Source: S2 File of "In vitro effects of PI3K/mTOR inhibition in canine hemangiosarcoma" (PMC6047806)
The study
The authors treat cell lines from dogs with hemangiosarcoma, an aggressive tumour, with VDC-597, a dual inhibitor of PI3K and mTOR, and test what this does to signalling, cell number, apoptosis, migration and VEGF production.

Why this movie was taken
It accompanies the live-imaging assay of proliferation and apoptosis. DEN-HSA cells in culture are treated with 2 µM VDC-597 and filmed in an IncuCyte imaging system. Red is NucLight Red, a nuclear fluorescent protein delivered by lentivirus, used to count viable cells. Green is YOYO-1, a dye added to the medium and used to label apoptotic cells. Both are overlaid on a greyscale image of the cells. Single panel, with no untreated control in this file. Scale bar 100 µm; the field is 0.60 x 0.27 mm. The printed clock runs from day 0, 0:00 to day 3, 12:00 (84 h), although the caption says 68 h; 30 frames, so roughly 3 h apart on average.

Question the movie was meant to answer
What happens over time to the number, shape and red and green labelling of the cells in the presence of the drug?

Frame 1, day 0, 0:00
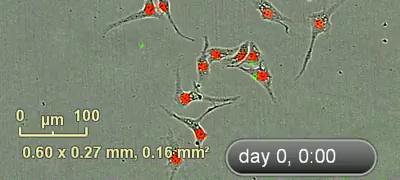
These are DEN-HSA cells, a canine hemangiosarcoma line with endothelial-like character, growing sparsely on plastic. In tumours of this kind, growth factor receptors feed PI3K, which recruits and activates AKT at the membrane; mTOR complexes downstream drive protein synthesis and cell growth, while AKT restrains apoptosis. PI3K also supports the actin protrusion used for crawling. VDC-597 blocks both kinases, so the experiment asks whether the cells stop dividing, change shape or die.

At the start the population looks alive and adherent. About a dozen cells each hold a compact NucLight Red nucleus, so their nuclei are intact and still retain the fluorescent protein. The cells are spindle-shaped or branched, with processes up to roughly 100 µm long that need firm adhesion and a working cytoskeleton. Five sit in a loose cluster and the rest are mostly alone or paired, leaving ample room to divide. Bright granules beside several nuclei are probably vesicles or vacuoles.

YOYO-1 cannot cross an intact membrane, and no nucleus is filled with it. Its few small specks, two against clustered cells and one on bare plastic, are more likely DNA-containing debris than dying cells. No drug effect can be judged yet.

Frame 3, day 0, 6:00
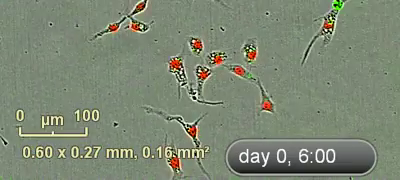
The cells are still moving and at least one has almost certainly divided, but many are pulling in their processes and filling with vacuoles. Four or five in the cluster become shorter and rounder, with bright and dark vesicles packed around nuclei that keep NucLight Red. mTOR inhibition is known to raise autophagy and lysosome formation, and PI3K-family inhibition can disturb endosomes, so either could underlie this. Without a control, the link to VDC-597 is a guess.

Between 0 and 3 h one cluster cell is replaced, in the same place, by two close nuclei, each about half the area of the original, while its four companions are all still there. The pair separates by 6 h but stays joined by a process. An uncaught mitosis fits best. Six hours has not stopped crawling either: one cell body travels roughly 50 µm toward the cluster, while a thin process stays behind. About 13 nuclei are visible, but traffic at the edges blurs that count.

A rounded, YOYO-1-positive body about 15 µm across now abuts the long cell at the upper edge. It is probably a dead cell or its remains; the neighbour keeps its nuclear label.

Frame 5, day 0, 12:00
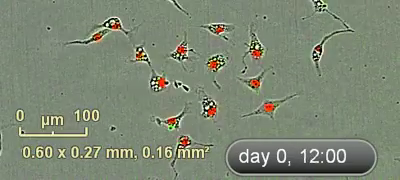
The cells' vacuoles are enlarging while the cells stay alive. In several, small granules have given way to clear compartments several micrometres wide that fill the cytoplasm and leave the nucleus to one side. Single autophagosomes are usually nearer 1 µm, so swollen endosomes or lysosomes now seem likelier, through disturbed membrane traffic or drug accumulating in acidic compartments. No marker here tests this.

The response is uneven: the probable daughter pair has separated, and both cells remain flat and nearly vacuole-free. Retraction was not a steady trend either. Several cells that were rounded at 6 h bear processes again, and the population keeps crawling and rearranging. A beaded strand in the cluster has broken into fragments without YOYO-1, so they are probably cytoplasm left by a retracting process.

About 14 nuclei keep NucLight Red, with no clear growth given traffic at the edges. YOYO-1 marks only a small body against one nucleated cell, probably debris; the larger labelled body has left view.

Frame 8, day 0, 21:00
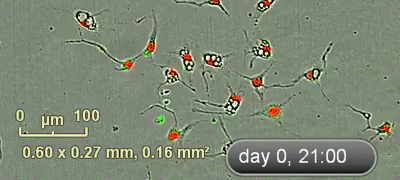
The vacuolated cells are consolidating many small compartments into fewer, larger ones, yet they stay alive. Cells packed with vacuoles a few micrometres wide at 12 h now hold a handful, many about 8 µm across. The cell near the upper left edge has two that occupy most of its body. Fusion of swollen endosomes or lysosomes is the likeliest cause, with too little fission or too much fluid to offset it. Loss of the lipid kinase PIKfyve produces a similar picture in other cells, but nothing here tests that.

These cells keep NucLight Red and still extend processes. The probable daughters remain flat and almost free of vacuoles, so the uneven response persists. About 15 nuclei are in view, some brought in by crawling, and no division is evident.

A 10 µm body, probably shed by a cell that moved away after 12 h, becomes YOYO-1-positive only after 18 h; labelled debris may have stuck to it. Faint YOYO-1-channel signal beside several intact nuclei could be endocytosed dye or autofluorescence, rather than death.

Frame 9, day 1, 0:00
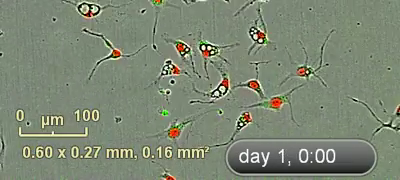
The cells remain alive and motile a day in, and the vacuoles are proving dynamic rather than steadily swelling. One cell had a vacuole about 8 by 14 µm at 21 h; it is now roughly 6 µm across, while the cell has spread more thin processes. Its compartment may have lost fluid, fragmented or fused with the plasma membrane, although a change in orientation could exaggerate the shrinkage. In contrast, a neighbour in the cluster now carries two or three larger vacuoles in place of several small ones, which fits continued fusion.

Vacuolation does not stop process extension: the two-vacuole cell near the upper left edge now has long processes at both ends. Among the less vacuolated cells, one crawls about 55 µm and trails a tail, so adhesion and cytoskeletal force persist despite the drug.

About 15 nuclei retain NucLight Red, with cells crossing the edges. No division is evident, and YOYO-1 fills no nucleus; its brightest signal remains on debris.

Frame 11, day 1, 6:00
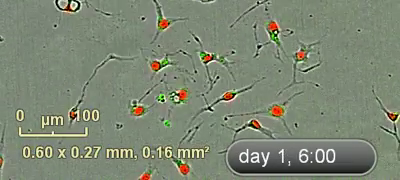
Most of the heavily vacuolated cells have now largely cleared their vacuoles without dying. In the cluster, cells packed with large compartments at 24 h lose them over two steps, flatten and keep NucLight Red in nuclei no longer wedged against vacuoles. Loss in several cells at once argues against simple reorientation. Fluid export, fission or fusion with the plasma membrane could do it, and falling active drug or adaptation could be the trigger, but no marker tests these. Clearing is not uniform: the cell at the upper left edge keeps its two large vacuoles, and one cluster cell retains smaller ones.

YOYO-1-channel granules now cluster beside intact nuclei, often where vacuoles were, which fits dye or autofluorescent material concentrated in endosomes or lysosomes. The brightest labelled bodies remain extracellular, probably debris.

Motility persists: one three-branched cell crawls about 110 µm, trailing a long tail. About 16 nuclei are in view, including edge cells, with no division evident.

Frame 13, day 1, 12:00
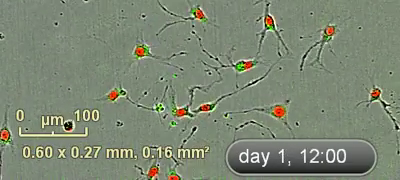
One cell has probably begun to die, the first convincing candidate in this field. Between 30 and 33 h the far-crawling three-branched cell, now beside the scale bar, loses its process of over 100 µm and becomes a dark ball about 15 µm across with only a trace of NucLight Red. It carried no large vacuoles beforehand, so its collapse does not look like the end point of vacuolation. It neither respreads nor divides over the next 3 h, which argues against mitotic rounding. YOYO-1 does not mark it, so its membrane may still exclude dye, as in early apoptosis. One death without a control cannot be assigned to VDC-597.

The other cells remain adherent and motile. The last heavily vacuolated cluster cell clears its large compartments, regrows processes and contacts a crawling neighbour whose tail exceeds 100 µm, while another keeps a vacuole beside its nucleus. YOYO-1-channel granules still surround intact nuclei, favouring endosomal or lysosomal contents over death.

About 13 nuclei remain visible, down from 16. The two-vacuole cell exits and another moves behind the clock, so the drop is mostly not death. No division is evident.

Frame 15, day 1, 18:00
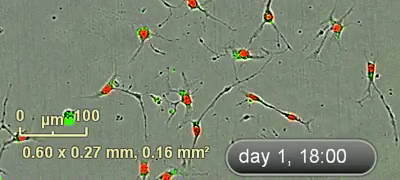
The dying cell has now lost its membrane barrier, while elsewhere another cell has almost certainly divided. The dark ball beside the scale bar takes up YOYO-1 by 39 h, overlapping residual red signal, and by 42 h YOYO-1 dominates. It shrank and rounded some 6 h or more before admitting dye, an order that fits apoptosis followed by secondary necrosis, though no caspase marker tests this.

Between 39 and 42 h, the flat cell with a large round nucleus is replaced by two spindle-shaped cells with smaller nuclei about 65 µm apart, still joined by a thin process. The neighbours are all accounted for, and visible nuclei rise from 13 to 14, so an uncaught mitosis is likelier than an arrival. At least this cell is not arrested by the drug.

Cytoskeletal remodelling also continues: a cell that keeps its vacuole forks its long process, thins the branch that touches labelled debris to a faint thread and extends the other to about 65 µm.

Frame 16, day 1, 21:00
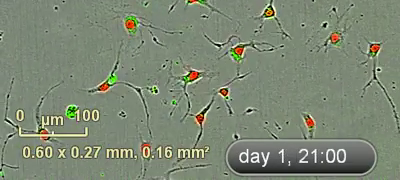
The two probable daughter cells have now separated completely, supporting the inferred division and showing that both remain viable and motile. Their bridge has gone and their nuclei, still NucLight Red-positive, lie roughly 135 µm apart. One apparently crawls about 45 µm to meet a neighbour, whose process of nearly 150 µm has retracted to about 40 µm, so protrusion and contraction remain active under the drug.

In the cell with the persistent vacuole, the formerly clear compartment becomes filled with YOYO-1-channel signal while the adjacent nucleus stays intact. Endocytosed dye or ingested labelled DNA is likelier than death. The same cell's thin branch thickens again where it meets a piece of labelled debris, which has become more compact and which the cell may have drawn inward.

The dead cell stays YOYO-1-positive and has lost visible NucLight Red, consistent with protein leakage or degradation. Thirteen nuclei remain, down one because a cell crawled out of the field, with no new death.

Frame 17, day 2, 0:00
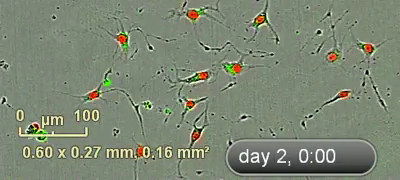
A second cell has probably begun to die. The cell on the scale bar, which had processes over 50 µm long at 45 h, has withdrawn them and become a dark, lumpy ball about 20 µm across that still holds some NucLight Red. The first dying cell looked much like this before admitting YOYO-1, so early apoptosis is likely, though mitotic rounding cannot be excluded yet. A YOYO-1-positive body beside it is probably the earlier corpse, gone from its place about 45 µm away and perhaps dragged in by the retracting process.

The other cells keep crawling. One of the probable daughters of the recent division moves about 80 µm in 3 h, among the longest steps in the movie, trailing a beaded tail. Elsewhere, cell bodies advance while beaded strands stay behind, so front movement seems to outpace rear detachment. The YOYO-1-filled compartment now sits about 30 µm from its nucleus, up from roughly 19; the cell body and the compartment have each shifted several micrometres in opposite directions, so the compartment may be left behind or shed.

Thirteen nuclei remain, counting the rounded cell.

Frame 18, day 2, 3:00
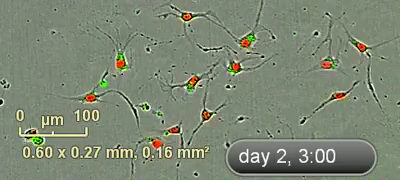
The second rounded cell is now more likely to be dying than dividing. After 3 h on the scale bar it has neither respread nor split, it looks smaller, and its NucLight Red has faded to a trace. The protein may be leaking out or being degraded. It shows no clear YOYO-1 of its own; the labelled body against it, probably the first corpse, is now more compact.

The other cells keep crawling. One carries its nucleus about 35 µm away from a fan of thin processes left behind, which fits a rear that releases more slowly than the body advances. Two cells low in the centre have each moved roughly 30-45 µm, though 3 h gaps leave unclear which is which.

YOYO-1-channel granules stay beside intact nuclei, shifting as cells reorient, as expected of endosomal or lysosomal contents. The larger filled compartment remains about 30 µm from its nucleus, so it has not been shed. Thirteen nuclei remain, including the rounded cell, and no division is evident.

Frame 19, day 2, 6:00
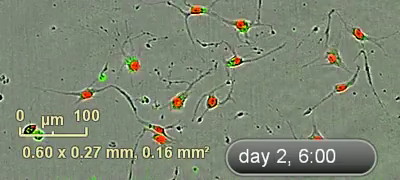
The cells remain highly motile at 54 h, and their rears still let go slowly. The cell in the middle of the field carries its body about 45 µm and becomes more compact, while its branched processes stay behind as a thinning, beaded network. The cell with the fan moves nearly 30 µm and rounds up a little, keeping a bright nucleus; its YOYO-1-channel granules now gather mainly on the side facing the abandoned fan. That fits vesicles repositioning as the cell repolarizes, but rounding makes this cell worth following.

Two cells above the scale label come to lie side by side, with a neighbour's process of over 100 µm now reaching them. Their nuclei were already separate, so this is contact, not division.

The ball on the scale bar still neither splits nor respreads and keeps only a trace of NucLight Red, further favouring death. Fourteen nuclei are visible, counting the ball; the gain is a cell emerging beside the clock.

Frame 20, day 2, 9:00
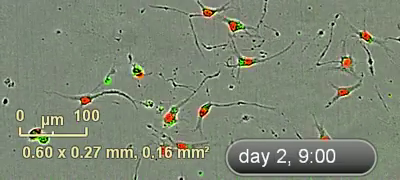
A third cell is probably starting to die, the fan cell I flagged at 54 h. Its fine processes are gone, leaving short stubs, and allowing for a small field shift, it collapsed in place into a dark, lumpy body about 17-20 µm across. Its NucLight Red is smaller and dimmer. YOYO-1-channel signal surrounds one side, where granules already lay, without clearly filling the nucleus, so it may still be vesicular. The two earlier rounded cells began this way, favouring apoptosis, though mitotic rounding remains possible. The rounded cell on the scale bar still neither divides nor respreads.

The others stay motile. One cell redistributes its arched processes into a single extension of about 100 µm, while the long cell pulls its process off the adjacent pair, whose nuclei also move apart. The YOYO-1-filled compartment stays put as its cell body retreats about 12 µm, favouring eventual abandonment. Fourteen nuclei remain, including both rounded cells, with no division evident.

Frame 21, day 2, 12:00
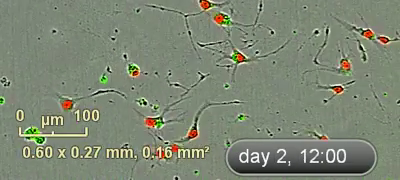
The second dying cell has lost its membrane barrier. The ball on the scale bar, dark with only a trace of NucLight Red at 57 h, is now YOYO-1-positive and has no clear red left. It rounded at least 12 h before admitting dye, repeating the first cell's order and ruling out mitotic arrest as the better reading. The former fan cell is still a compact ball with a nucleus holding NucLight Red beside vesicular YOYO-1-channel signal; it has neither split nor respread, so early death stays likely but unproven.

Several scattered dark fragments also become YOYO-1-positive, probably as their membranes fail, though a brighter exposure could contribute.

The survivors keep crawling. The left-hand cell advances about 20 µm and loses its visible link to the YOYO-1-filled compartment, which now looks abandoned. Two central cells move about 20-35 µm, one with its granules behind the nucleus.

Fourteen nuclei keep NucLight Red: the ball drops out and a neighbour enters from the right edge, so no division is implied.

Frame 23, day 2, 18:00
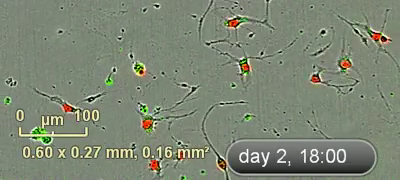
A fourth cell has probably begun to die at the right edge. The cell that entered there by 60 h kept a distinct NucLight Red nucleus of its own at 63 h; now it has collapsed against its neighbour into a small dark body with only a rim of red. The former fan cell is further along: it stays in place as a ball about 9 h after it was first seen rounded, its NucLight Red shrinks and darkens, and YOYO-1 signal spreads around it and begins to overlap the remaining red. The nucleus is not clearly filled with dye, so overlying vesicles could still explain the overlap.

The survivors are repolarizing. The left-hand cell grows a process of about 60 µm on the side opposite its old one, which narrows to a spindle-shaped swelling joined to the cell by a faint thread at most. The long cell beside the clock advances nearly 60 µm and trails a tail of about 140 µm; its slim, dark body and dimmer nucleus merit watching. A lower-central cell comes to touch labelled debris.

Nuclei fall from 14 to 12, counting the dying cells, because one cell leaves through the upper edge and another disappears behind the clock. No division is evident.

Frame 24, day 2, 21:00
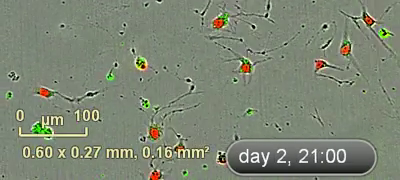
A fifth cell is probably dying, the long cell I flagged beside the clock, while the fourth has now lost its membrane barrier. Within 3 h the long cell loses its 140 µm tail and collapses into a dark, lumpy ball about 15 µm across with only a trace of NucLight Red and no clear YOYO-1, as the first two dying cells did. At the right edge, the collapsed cell stays where it was and becomes filled with YOYO-1, with no red left, while the neighbour it lay against crawls about 22 µm away. It had an intact-looking nucleus 6 h ago, so its collapse and membrane failure ran faster than in the earlier deaths. The former fan cell lies between these stages: YOYO-1 overlaps much of its remaining red signal, so its membrane is probably failing 12 h after it was first seen rounded.

Survivors stay motile. The left-hand cell moves about 40 µm along its new process, trailing a strand that reaches the swelling left behind, which therefore still seems tethered. The lower-central cell moves off its labelled debris. About ten nuclei stay clearly red, including the fan cell's; no division is evident.

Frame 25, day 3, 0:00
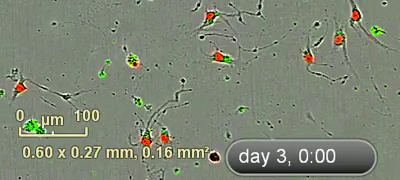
The survivors are still crawling with rears that release slowly, and the left-hand cell is drawing in the swelling on its tail. The cell body advances about 25 µm, a continuous strand now joins it to the swelling, and the swelling itself shifts about 25 µm toward the cell. Contraction of a tethered tail, or cytoplasm flowing along it, could do this. The central cell moves about 30 µm, with its YOYO-1-channel granules now behind its nucleus.

Beside the clock, the fifth dying cell has become a rounder, dark ball about 17 µm across with a trace of NucLight Red and no clear YOYO-1, supporting early death. The former fan cell hardly changes; its persistent red signal leaves complete membrane failure unproven. A bead on debris nearby becomes YOYO-1-positive, without any nucleus of its own.

About nine nuclei stay clearly red. The lowest cell probably exited, leaving processes behind; no division is evident.

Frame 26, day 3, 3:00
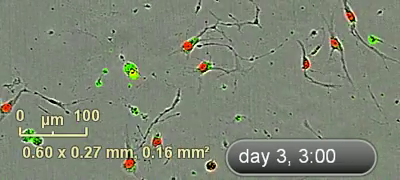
The former fan cell has now almost certainly lost its membrane barrier. YOYO-1 fills nearly the whole body, and the spot where NucLight Red persisted becomes a zone where both labels overlap, so dye is probably reaching DNA. This comes about 18 h after it was first seen rounded, longer than in the earlier deaths. The delay again fits apoptosis followed by secondary necrosis, though no caspase marker tests it. The fifth dying cell, beside the clock, stays a dark ball without clear YOYO-1.

Allowing for a field shift, the survivors remain motile. The upper central cell advances about 40 µm and its neighbour about 20 µm, with YOYO-1-channel granules still behind its nucleus. One lower cell moves about 30 µm from its long process, whose kink straightens and distal side branch disappears, as tension from the departing body could cause. The left-hand cell keeps its tether, and the swelling stretches along it and shifts about 15 µm more toward the cell, so retrieval continues but more slowly.

Eight nuclei stay clearly red outside the dying cells, with no division evident.

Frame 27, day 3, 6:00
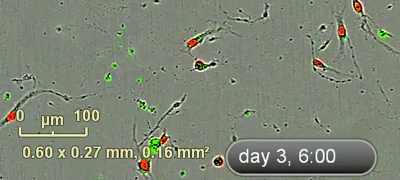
Dead cells are losing their hold on the dish, while the survivors draw in processes. The former fan cell and the pair of corpses clumped on the scale bar, the first and second cells to die, all leave their sites within 3 h, and a YOYO-1-positive body appears against a nearly stationary lower cell. At least one corpse probably detached, drifted 100 µm or more and resettled, but the frames cannot say which. The lower cell's own nucleus keeps NucLight Red, so the dye does not mark its death.

The central cell now needs watching: it has lost its long process and become a compact, bright-edged body, with less visible red signal and YOYO-1-channel granules crowding it. This resembles the start of earlier deaths, but repolarization or mitotic rounding remains possible. Its upper neighbour loses its arched process and leaves a branched strand behind.

The left-hand cell's swelling now sits at the end of one thick, smooth process, so it is still part of the cell. The fifth dying cell still excludes YOYO-1. Eight nuclei stay red outside it, counting the compact central cell, with no division evident.

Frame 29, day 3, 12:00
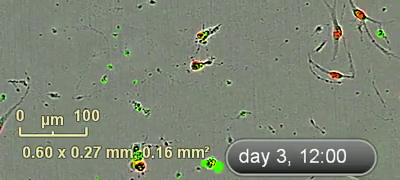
Death is now reaching most of the remaining cells in the centre of the field. Within 3 h the two lower cells beside the labelled corpse lose their processes and collapse into a lumpy aggregate with it, leaving beaded fragments behind; by 84 h one rounded body shows mixed NucLight Red and YOYO-1. The attached corpse obscures whether their own membranes have failed.

The fifth dying cell still excludes YOYO-1 at 81 h, then becomes positive by 84 h, about 15 h after it was first seen rounded, again fitting apoptosis before secondary necrosis. Signal spreading beyond its body may be released DNA.

The compact central cell neither respreads nor divides, and its upper neighbour shortens into a granule-crowded body with a smaller nucleus, so both are probably dying.

Three cells on the right stay extended. One moves its nucleus about 35 µm; followed back, it is a daughter of the division seen at 42 h, so it has lived at least 42 h since. The left-hand cell nearly exits, and the swelling it had been drawing in is finally left behind as a separate fragment. Overall, I inferred two divisions and several deaths, but without a control, none can be assigned to VDC-597.

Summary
PI3K and mTOR normally support growth, survival and actin-driven crawling in these cells, and VDC-597 inhibits both. About a dozen spindle-shaped or branched cells keep NucLight Red at the start. From 6 to 24 h many fill with vacuoles, which merge into larger compartments; most have cleared by 30 h without death. The cells keep crawling, often trailing long, thin rears: nuclei move about 15 µm per 3 h (median) through 48 h and about 12 µm from 48 to 72 h. Two cells almost certainly divide, one before 3 h and one between 39 and 42 h; a daughter of the second is still extended at 84 h.

Death comes late and mostly one cell at a time. Five cells round up or collapse, first seen at about 33, 48, 57, 66 and 69 h. NucLight Red fades, and YOYO-1 entry follows roughly 3-18 h later, an order that fits apoptosis followed by secondary necrosis. By 84 h four central cells have also collapsed, while three on the right and one leaving at the left still have extended processes.

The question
The movie answers this partly. Visible nuclei rise slightly, from about 12 at 0 h to about 16 at 30 h, then fall to 12 by 66 h and to only a few in extended cells at 84 h. Crawling across the edges and the clock overlay account for much of the change, so the count is not a growth curve. Shape goes from spindle-shaped to vacuolated (6-24 h), then branched (30-51 h), then increasingly rounded. YOYO-1 moves from a few specks to dead bodies (39, 60, 69, 75 and 84 h) and scattered debris. In canine osteosarcoma lines, the same drug raised the YOYO-1-positive fraction with dose over 48 h against vehicle [PMC12799522]. Without an untreated control here, neither low division nor death can be assigned to VDC-597.

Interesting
1. Vacuoles form, merge and clear in living cells (6-30 h). The timing is clear, the cause is not: disturbed PI3K-family lipid signalling, drug trapped in acidic compartments, or plating stress are all possible. Another dual PI3K/mTOR inhibitor causes reversible endocytic vacuoles in some tumour lines by also blocking VPS34 [PMC12736009], but there they shrank after the drug was removed, and nothing here tests VDC-597 on VPS34. The first cell to die had no large vacuoles, so vacuolation and death may be separate. Film vehicle controls and drug washout with LAMP1, EEA1 and PI3P reporters, and compare VPS34 and PIKfyve inhibitors.

2. YOYO-1-channel granules accumulate beside intact nuclei from about 21 h, often where vacuoles had been. I am fairly sure they are not death; they are probably endocytosed dye, ingested DNA or autofluorescence. They could inflate automated apoptosis counts. Omit the dye, add DNase, co-label lysosomes, and compare counts with caspase-3/7 and annexin V.

3. Cell bodies advance while beaded rears stay behind, and one tethered swelling is drawn toward its cell (69-75 h) but is finally left as a fragment by 84 h. Slow adhesion turnover or weak rear contraction could explain this, but it may be normal for this line. Image paxillin and actin with and without drug, and measure tail lifetime, including after myosin inhibition.

